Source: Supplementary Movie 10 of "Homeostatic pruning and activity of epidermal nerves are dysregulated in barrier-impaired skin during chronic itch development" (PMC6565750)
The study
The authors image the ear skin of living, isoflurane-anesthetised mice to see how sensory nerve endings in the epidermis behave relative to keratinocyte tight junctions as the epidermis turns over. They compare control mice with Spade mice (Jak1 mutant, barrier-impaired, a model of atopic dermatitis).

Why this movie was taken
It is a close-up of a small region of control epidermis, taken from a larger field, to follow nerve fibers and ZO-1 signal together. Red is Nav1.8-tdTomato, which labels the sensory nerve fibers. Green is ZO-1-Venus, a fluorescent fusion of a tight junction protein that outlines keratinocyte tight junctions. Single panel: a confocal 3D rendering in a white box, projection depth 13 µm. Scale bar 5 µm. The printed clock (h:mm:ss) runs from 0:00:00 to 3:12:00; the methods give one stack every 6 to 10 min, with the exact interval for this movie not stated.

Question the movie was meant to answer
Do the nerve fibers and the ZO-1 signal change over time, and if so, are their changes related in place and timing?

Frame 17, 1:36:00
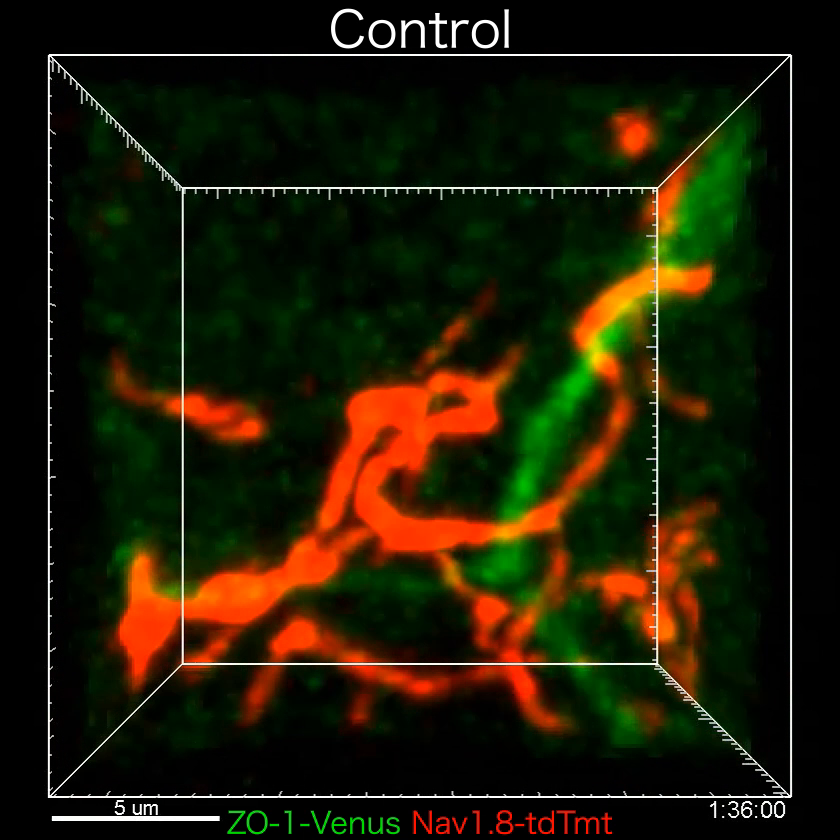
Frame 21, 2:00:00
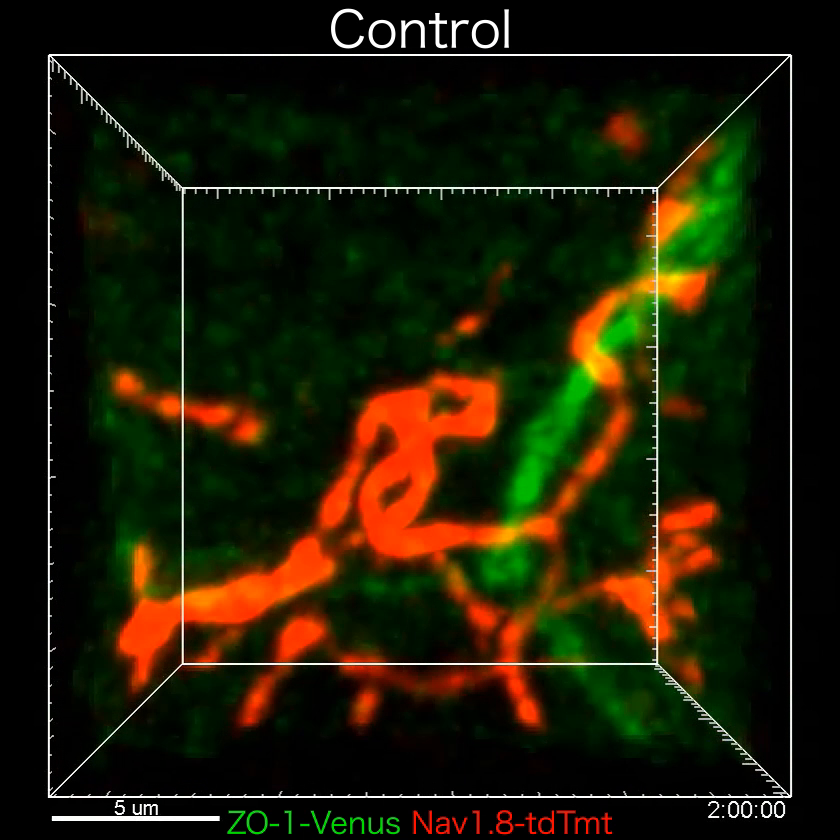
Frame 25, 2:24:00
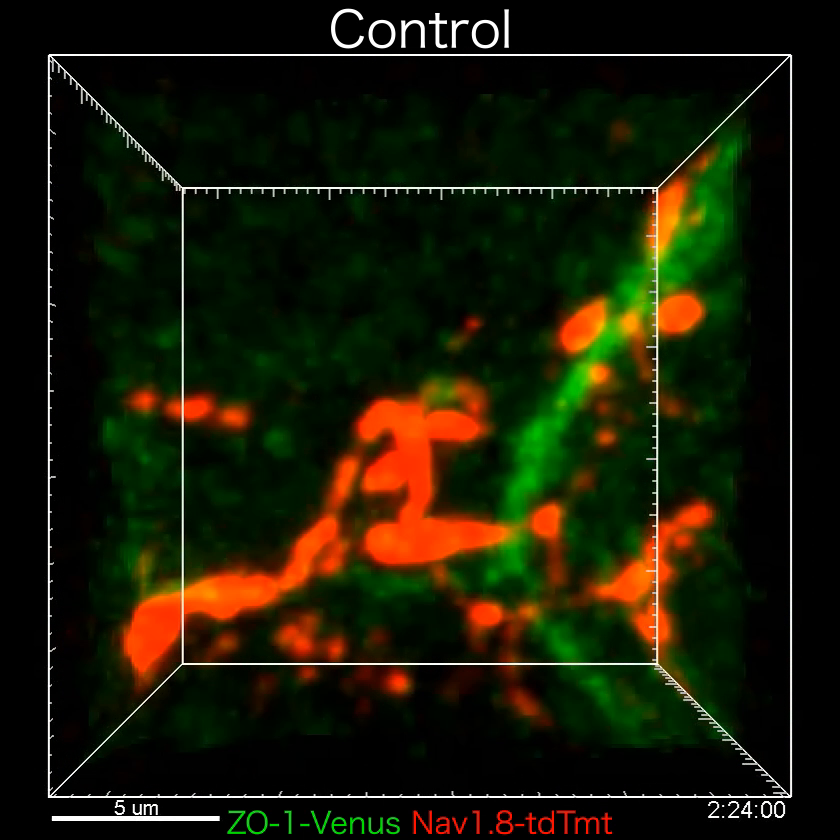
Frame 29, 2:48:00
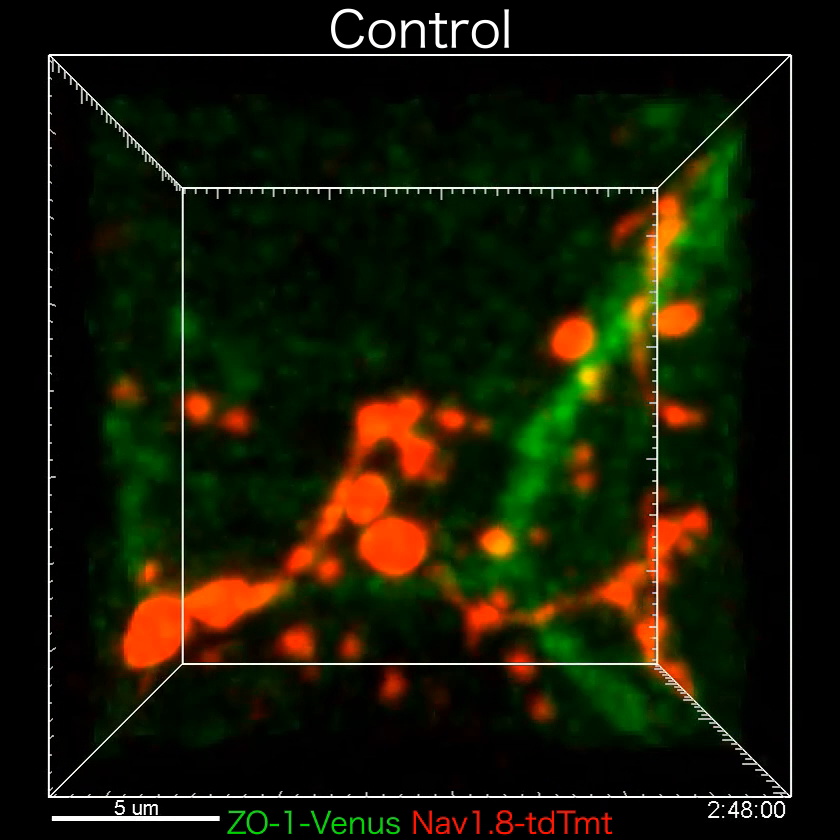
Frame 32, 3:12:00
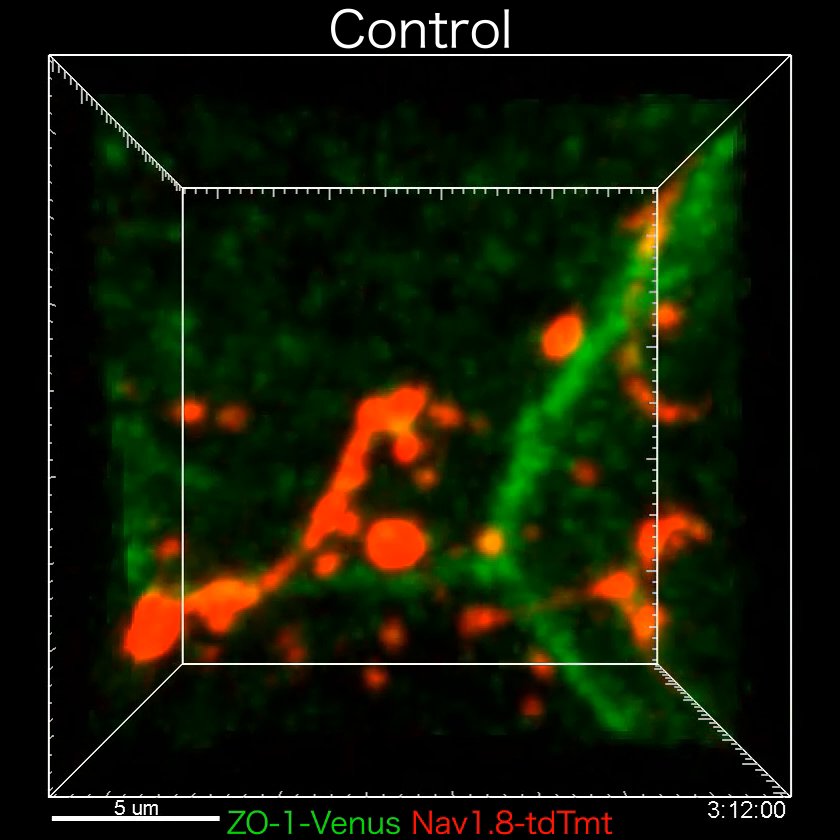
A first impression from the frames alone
Separate branches fragment within one six-minute interval after two hours of reversible breaks. Seen: at 2:18 the curved branch and the lower arcing fiber are still continuous; at 2:24 both are beads, and the distant side process, already thin and beaded, has broken into separate dots. Earlier breaks (inner loop strand, side link) had rejoined. Branches on and off visible ZO-1 fail together, so local junction contact cannot be the only trigger. Inference: a shared signal, such as calcium entry, local energy failure or a mechanical or ischemic event, pushes part of the arbor past a threshold. Whether these branches belong to one axon is not known.

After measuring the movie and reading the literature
Three mapped nerve prunings nearly coincide
In one field of normal mouse ear skin, fine nerve branches spread over about 70 µm, mapped in the paper as three separate prunings, mostly break into beads within about three six-minute frames, while thicker trunks and neighbouring fibres stay whole.

Sensory endings in normal epidermis are pruned: a stretch of fibre beads, breaks into spheres and disappears. The first reader saw several branches in this close-up fail together. That is largely right but stated too tightly. Of nine thin branch paths measured in Movies 10 and 6, seven developed clear gaps in frames 24-26, four of them at frame 25 (2:24); two failed late, and neither of two trunk stretches failed. The side process is clearly broken only at 2:30. The claimed earlier reversible breaks are small dips in brightness and are not established.

The parent field, Movie 5, gives the wider picture. Isolated beads in one patch rose from a mean of 11 to 35 across the event, while the rest of the field rose only from 41 to 47. The tissue did not jump (0.1 px) and brightness did not step. Movie 6, from the same field, shows its own branches beading faintly at 2:18 and breaking at 2:24 to 2:30. The paper draws these branches as three prunings, two at a new tight junction and one away from it. Its printed panels contain the timing, but in the passages I read it does not say that they nearly coincide.

What is untested matters most: whether these branches belong to one axon, whether calcium rose here, and what the trigger was. The best reading is that thin distal branches of one arbor, or of closely bundled axons, fail as a compartment. Beaded branches cluster around a common trunk, and intact fibres run beside and between them, which argues against light damage or poor blood supply acting by position. Separate cuts with a common local cause remain possible. The calcium part of the reader's inference is mostly the paper's own result; in one control pruning in Movie 12, four pieces rise within 90 s of each other. The authors leave cause and consequence open.

Fast fragmentation of a length of axon is known from cut zebrafish axons, and a Spade offcut does it in Movie 9, whereas Movie 4 shows a slower pruning. So the kinetics are ordinary. What is left as new is one field in which junction and non-junction prunings nearly coincide and may be one arbor-level event. It has no replicate. Sparse labelling with second-scale calcium imaging would decide it.

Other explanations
1. Three local severings close in time, as the paper's drawing implies. For: new ZO-1 lines near two sites and a ZO-1 punctum near the third; onsets are spread over three frames. Against: if independent and uniform over 32 frames, three falling within three frames has odds of a few in a hundred (rough, post hoc, one field). A common local cause, such as one turning-over keratinocyte neighbourhood, would remove even that. Likelihood 0.2.
2. One proximal cut, then Wallerian-type fragmentation of the detached part. For: the offcut in Movie 9 and zebrafish cut axons. Against: the two measured trunk stretches stay whole and I saw no upstream cut; one outside the box or unresolved is possible. Likelihood 0.13.
3. Laser dose, heating, ischemia or motion. For: repeated scanning for over 2 h with red falling steadily; the rest of the field also gains a few beads (40.6 to 46.5). Against: 0.1 px shift, no brightness step, intact fibres intermingled. Phototoxicity selecting one weak axon is not excluded. Likelihood 0.1.
4. Rendering artefact. Against: seen in three renderings and two printed figures and does not recover in most paths. Likelihood under 0.02.

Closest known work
PMC6565750 (source, opened): same branches and event, plus calcium during pruning; treats the three as separate prunings.
PMC3780720 (opened): nearest other paper opened. Severed zebrafish lateral-line axons fragment after a lag, sometimes synchronously along a segment within two minutes, sometimes in a saltatory way. Same kinetics; differs in laser cut, species and no comparison of separate branch sites.
PMC10110399 (opened, a check, only the reference list matched): zebrafish skin axon degeneration and clearance after injury (abstract).
PMC6399429 and PMC8973397 (abstracts): TRPV1-dependent calcium entry in DRG axon degeneration in vitro.
PMC9856751 (abstract): Drosophila neurites torn by tissue forces, relevant to a mechanical trigger.
Left as new: only that, in one uninjured adult mouse field, prunings mapped to junction and non-junction sites nearly coincide.

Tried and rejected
Tile-wise decorrelation over Movie 5 showed no cluster at 24->25 (4 tiles above threshold, and 16 at the last step); it missed an event plain by eye and was dropped, with its patch intensities. A global bead index and round-object count and a regional count do see it. Component counts in Movie 10 see it weakly (17 to 24). Two of nine thin paths did not fail in the window (upper curved, right spike). The rest of Movie 5 gained beads slightly. In Movie 12, blobs outside the pruned region had scattered onsets (19.5-69 min) and were set aside as noise or unrelated spots by eye. I did not assign each Movie 6 path to Pruning 1 or 2 by measurement, nor time the second pruning in Movie 12. A spreading front cannot be tested at 6-min sampling.

